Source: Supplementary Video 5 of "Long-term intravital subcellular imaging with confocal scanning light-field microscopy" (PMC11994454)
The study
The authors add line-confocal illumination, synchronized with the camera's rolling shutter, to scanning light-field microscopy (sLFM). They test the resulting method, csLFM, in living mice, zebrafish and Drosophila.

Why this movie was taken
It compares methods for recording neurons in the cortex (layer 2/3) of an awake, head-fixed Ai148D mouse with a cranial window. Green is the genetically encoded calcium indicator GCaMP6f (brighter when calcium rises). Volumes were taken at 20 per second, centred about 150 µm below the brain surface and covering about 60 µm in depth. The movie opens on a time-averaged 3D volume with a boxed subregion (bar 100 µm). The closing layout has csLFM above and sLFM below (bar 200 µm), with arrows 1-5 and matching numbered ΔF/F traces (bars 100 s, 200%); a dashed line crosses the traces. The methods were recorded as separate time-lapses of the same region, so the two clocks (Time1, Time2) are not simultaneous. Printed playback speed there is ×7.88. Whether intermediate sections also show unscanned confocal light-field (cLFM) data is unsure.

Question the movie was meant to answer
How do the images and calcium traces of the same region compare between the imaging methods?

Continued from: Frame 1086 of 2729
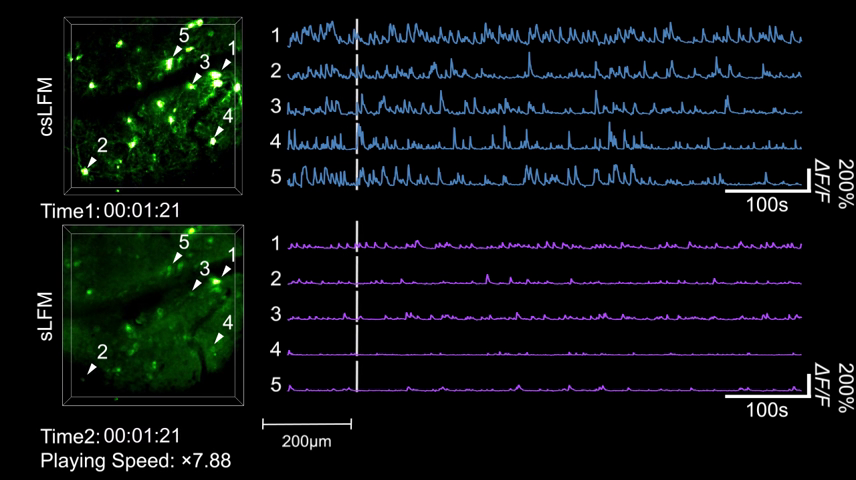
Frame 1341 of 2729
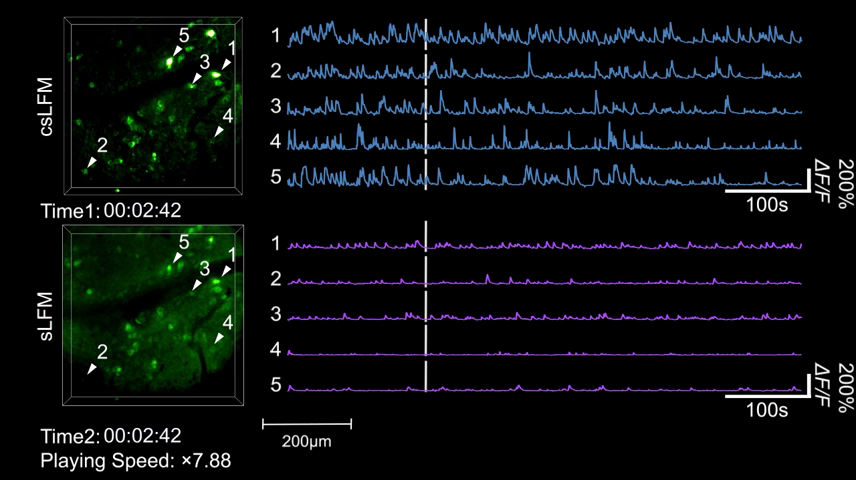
The csLFM population moves from dense shared activity into a patchier state, though not in one step. Neuron 4 falls from saturated to a faint ring by 94 seconds as most fine neurites dim, then a brief burst at 100 seconds relights neuron 4, central somata and their neurites, and a weaker one follows at 129. This rise and fall supports calcium signals rather than fixed labelling as the source of the network. Neuron 5 is still bright at 162 seconds and a cell near the far edge is newly bright, so bleaching or a uniform depth shift is unlikely to explain the quieting.

Neuron 1 and its close neighbour separate in time: both are bright at 81 seconds, but by 121 the neighbour has faded while neuron 1 is intense. At 149 seconds curved neurites running from neuron 1 light up while neuron 1 is saturated and the neighbour dim; two seconds later the neighbour brightens and the neurites are dark. They therefore most likely belong to neuron 1, probably as dendrites invaded by its spikes, although an axon or a local dendritic event is possible.

In the separate sLFM recording, neuron 2 appears briefly near 135 seconds. At 141, neuron 5, the solitary soma and several lower cells brighten together and the haze rises by about a fifth, so neuropil active with the cells may feed the background. Neuron 5's trace still rises only about 30%.

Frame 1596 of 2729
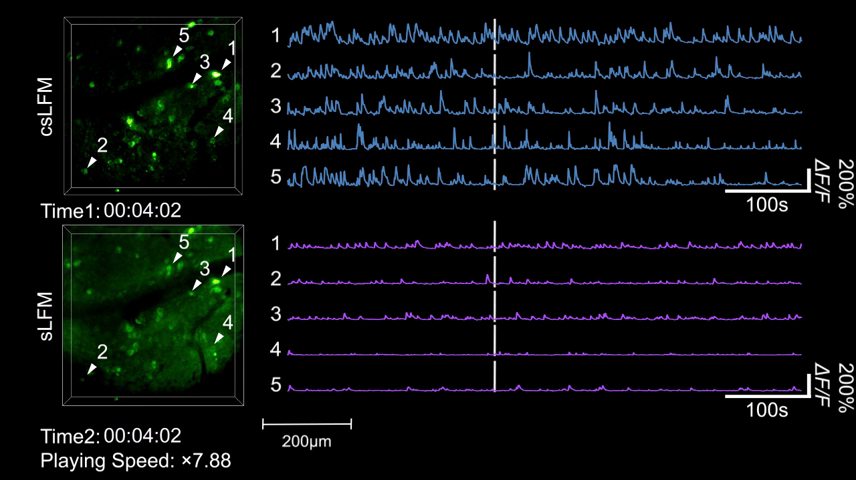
The csLFM population keeps firing, but its active membership changes. Neuron 2 lights up at 174 seconds and again near 191 and 208, and is faint by 242; neuron 3 has one of its largest transients at 180; neuron 5 falls from bright to modest. Neuron 5's full trace shows large transients returning later, so bleaching is unlikely. A soma across the field from neuron 1 is strong at 242. Such turnover suggests that each cell's own inputs shape its spiking as well as any shared drive.

Single cells also reveal their processes. At 165 seconds one small soma in the neuropil lights with a whole radiating arbor, then fades within about three seconds while the cells around it hardly change. At 231 seconds the curved neurites below neuron 1 light again with neuron 1 bright and its neighbour dim. Such one-cell events fit calcium in that cell's own dendrites better than movement in depth, which should affect neighbours too.

In the separate sLFM recording, neuron 5 and other upper cells flare at 179-182 seconds. Neuron 2 has its largest transient near 233, when a thin process and fine streaks show at the dim margin of the field, where haze is weakest; its soma is barely visible by 242. Neuron 4 and a spot beside it brighten briefly near 235 with only a slight trace rise, as haze dilution would predict, though weak activity would too.

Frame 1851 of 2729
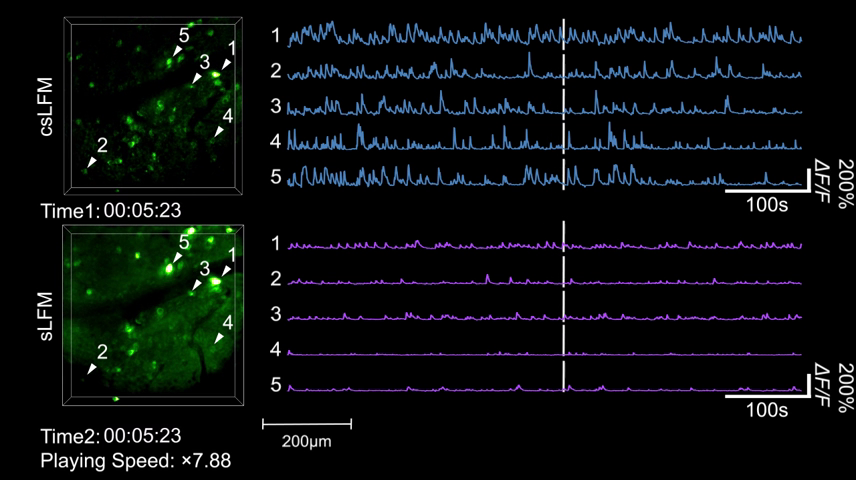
In the separate csLFM recording, the neurons pass through a brief shared event and return to patchy firing. At 282 seconds neurons 2 and 5 brighten together: neuron 2 reaches its largest transient, near 200%, and neuron 5 enters a run of big ones. That run confirms that its earlier dimming was not bleaching. A long straight process and finer branches light with neuron 2 at 282 and are nearly gone about two seconds later, while its soma is still bright, as expected of thin dendrites that clear calcium faster than a soma. By 323 seconds neuron 2 is faint again and neuron 5 modest. Neuron 1 keeps producing frequent transients of its own, so it shows no clear tie to this event.

In sLFM, neuron 5 flares near 269 seconds alongside several cells across the upper field. At 310 seconds a different set lights, including the solitary soma across the band, while neuron 5 is dim; neuron 5 brightens afresh by 323. Its trace rises only modestly, which fits haze raising its baseline, though display saturation exaggerates the image. The haze is about a tenth brighter at 269 but barely changed at 310, so the background may carry shared signal into the traces in some events and not others.

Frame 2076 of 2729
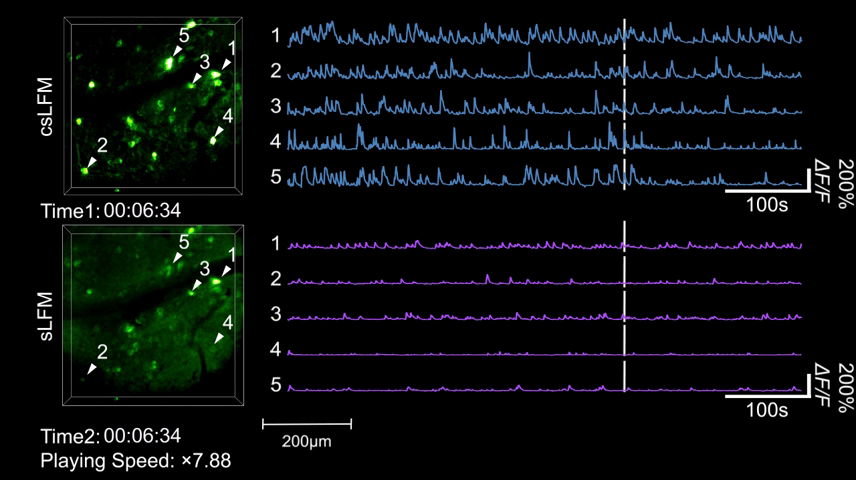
In csLFM, the network goes from sparse firing into its strongest shared burst so far. At 358 seconds few cells are bright; under two seconds later neurons 4 and 5, the solitary soma and many central cells are saturated and dendritic arbors light across the field. Recruitment is staggered: one lower cell's arbor and neuron 4 lead at 359, neurons 2 and 3 peak near 361, and a central group flares again at 364, before the neurites go dark by 366. Neuron 1 does not share the peak: it sinks to a low by 370 while its close neighbour saturates.

Smaller events follow: a single cell with its radiating arbor at 375, neuron 4 near 377, central cells again at 383, and neurons 2 and 4 at 394. GCaMP6f had time to fade between these. A common drive, perhaps arousal or movement, could open the episode while each cell's own inputs set its timing.

In the separate sLFM recording, neuron 5 and many other cells flare at 329 seconds and most strongly at 367-369, with the haze up by a third or more; between them neuron 5 also brightens at 347. At 329 one cell's arbor shows through the haze, so neurites are not always lost. Neuron 4 also lights at 329, yet its trace rises only about 15-20%, fitting dilution by a high baseline.

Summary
In layer 2/3 of an awake mouse, spiking opens calcium channels; GCaMP6f brightens as calcium enters and fades as pumps and buffers clear it. The opening averages show mean brightness only: unequal somata, some with probable unlabelled nuclei, and fine neurites around dark bands, probably vessels or their shadows.

During the csLFM recording, shared bursts lit many somata and their neurites near 7-9, 18, 62, 81, 100 and, more weakly, 129 s. Patchier firing followed, with neurons 2 and 5 together at 282 s, until the strongest burst at 359-364 s. No network-wide burst followed that one, and neurons 4 and 5 were quieter after roughly 420 s. Neuron 1 fired almost throughout but was low near 65-70 and 365-370 s, while its close neighbour was saturated. Between bursts, single cells lit with their own processes (149, 165, 231, 282 and 375 s). Shared drive plus cell-specific input could explain this pattern.

In the separate sLFM recording, neuron 5 and many other cells flared together near 3, 141, 180, 269, 329, 367, 399 and 591 s, usually with brighter haze.

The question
Partly answered. csLFM separates somata, rings and neurites that sLFM buries in haze (frames 226-421, especially 371). Probable cLFM in frame 536, labelled by 566, has little haze but loses neurites, nuclear interiors and depth detail. Read against the scale bar, the largest transients of neurons 1-5 reach about 150-220% ΔF/F in csLFM but only about 35-65% in sLFM, with neuron 4 lowest (frames 831-2726). Haze raising baseline fluorescence is the likeliest reason. sLFM still detects somatic events, and even an arbor in strong bursts (frame 1871). However, the recordings were separate, so different activity may contribute and events cannot be matched. No cLFM traces or electrical spike record appear, so accuracy remains untested.

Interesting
First, csLFM network bursts cluster in the first 130 s and at 359-364 s, and neurons 4 and 5 lost most large transients after about 420 s while neurons 1-3 still had some. A change in behavioural state could do this. I am confident of the change, but not its cause. Pupil, running and whisker recordings, repeated across sessions, could test it.

Second, processes light with single somata: curved neurites with neuron 1 at 149 and again at 231 s, whole arbors at 165 and 375 s, and a long process with neuron 2 at 282 s. Neighbours hardly change, and cells stay within about 1 µm sideways, so calcium in the cell's own dendrites is more likely than motion. In layer 5 neurons, strong somato-dendritic coupling can follow high-frequency somatic bursts or strong dendritic input (PMC6974354). Confidence is moderate to high that this is calcium, low about which mechanism. A calcium-independent red label and paired soma-dendrite recording would help.

Third, neuron 1 falls to its lowest level during or just after two large bursts. It might be inhibited, belong to another cell class or simply pause; the background subtraction behind the trace could add to the dip, but its soma also dims in the images. Confidence is low with two cases. Longer recordings with cell-type markers could decide.

